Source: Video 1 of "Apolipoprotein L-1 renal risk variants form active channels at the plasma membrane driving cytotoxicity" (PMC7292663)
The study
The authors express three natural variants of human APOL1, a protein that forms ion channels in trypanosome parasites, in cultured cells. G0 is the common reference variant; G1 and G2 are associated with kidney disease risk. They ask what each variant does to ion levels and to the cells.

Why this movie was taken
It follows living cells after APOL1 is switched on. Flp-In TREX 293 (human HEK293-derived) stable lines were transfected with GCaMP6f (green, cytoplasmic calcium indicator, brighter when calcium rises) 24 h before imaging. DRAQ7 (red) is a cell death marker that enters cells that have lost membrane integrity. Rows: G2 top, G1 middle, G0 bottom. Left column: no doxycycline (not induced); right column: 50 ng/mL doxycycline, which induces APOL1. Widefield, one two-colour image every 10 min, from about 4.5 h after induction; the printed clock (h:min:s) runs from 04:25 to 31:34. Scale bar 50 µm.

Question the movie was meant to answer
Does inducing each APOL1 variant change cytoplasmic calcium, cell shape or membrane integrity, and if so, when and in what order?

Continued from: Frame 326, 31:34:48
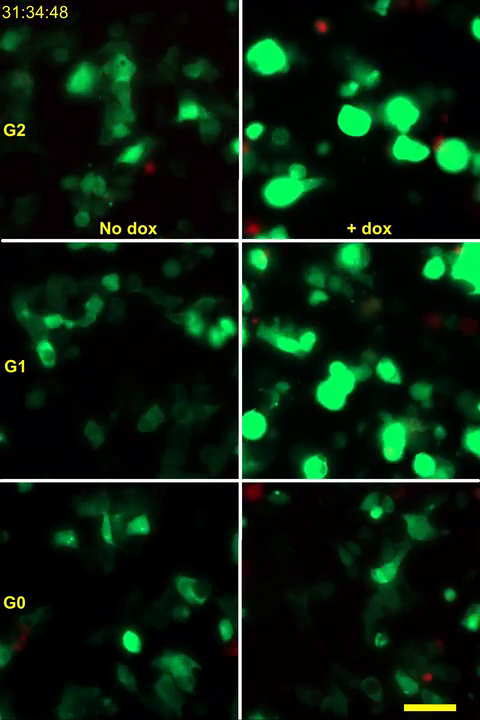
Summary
HEK293 cells keep cytoplasmic calcium low by pumping out what leaks in, and that low calcium helps preserve spreading and adhesion. Until about 11 h, induced cells of all three lines crawled and reshaped like uninduced ones, with modest brightening in G2. From about 12:48–16:19, G2 and fewer G1 cells brightened and rounded, probably because calcium entry or release began to outrun the pumps as APOL1 accumulated. A G1 cell brightened while still angular, doubling its total signal at 16:39–16:49, then rounded by 17:39. Another G1 cell flared about fivefold as it rounded at 20:10. G1 caught up with G2 mainly between about 21 and 25 h; one large G1 cell brightened while broad and angular. Rounded cells looked broad, with probable ion and water entry, and some G2 cells seemed to detach. Two G1 cells probably ruptured (17:59–18:20 and 26:22–26:33), losing indicator as DRAQ7 appeared, and a dim G2 cell gained DRAQ7 slowly from about 21:31. By 31:34 many bright G2 and G1 cells remained sealed. Induced G0 cells mostly stayed dim, spread and motile, as did most uninduced cells.

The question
Partly. Inducing G2 or G1, but not G0, was followed by a sustained GCaMP6f rise, rounding and probable swelling, with membrane failure late and rare. Compare 04:25, where the lines look alike, with 16:19, 22:11 and 31:34. Cells at the top of the brightness range covered about 8% of the induced G2 and G1 fields at the end, against under 1% at the start and under 0.5% in the other four fields at the end. The order is less secure. The G1 cell at 16:39–17:39 and the spread edge cell support calcium before rounding, and a companion movie of the same study shows a G1 cell bright while still angular before it balls up. Many others brightened as they rounded. Thickness raises local brightness, and total signal also grew about 2.5-fold in uninduced G0, so indicator accumulation or cell number adds too. DRAQ7 appeared in every condition, often as drifting debris, so variant-specific death is not established. One field per condition, with unknown APOL1 levels, cannot identify the channel, its location or the calcium source; in other HEK293 work G1 released ER calcium [PMC10904047].

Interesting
1. The central G1 cell stayed bright and excluded DRAQ7 for about 14 h after rounding, while a dimmer G1 cell ruptured little more than six hours after its flare. High calcium may be survivable, with rupture needing another step such as ATP or potassium loss. The delays are fairly certain; the cause is a guess. Combine DRAQ7 with ATP and potassium reporters, and vary external calcium or sodium.

2. Induced G1 cells differed widely, and some recovered: one flared at 17:19 and dimmed by 17:39, a rounded neighbour became angular by 18:20, and a large edge ball re-spread by 18:40 before brightening again while spread. Some cells may clear a leak, perhaps depending on APOL1 dose. The shape recoveries are fairly sure; late division could explain the edge ball, and the dose link is untested. Image a ratiometric calcium indicator, then stain the same cells for APOL1.

3. One bright G2 body vanished within ten minutes at 30:14–30:24, leaving a dim, granular ghost without DRAQ7 an hour later, while a dim G2 cell took up DRAQ7 over hours without brightening in view. Membranes may fail by abrupt rupture or slow leak, or these may be a fragment and an overlapping dead cell; I am unsure. Use confocal imaging with nuclear and membrane labels, and an osmotic protectant.

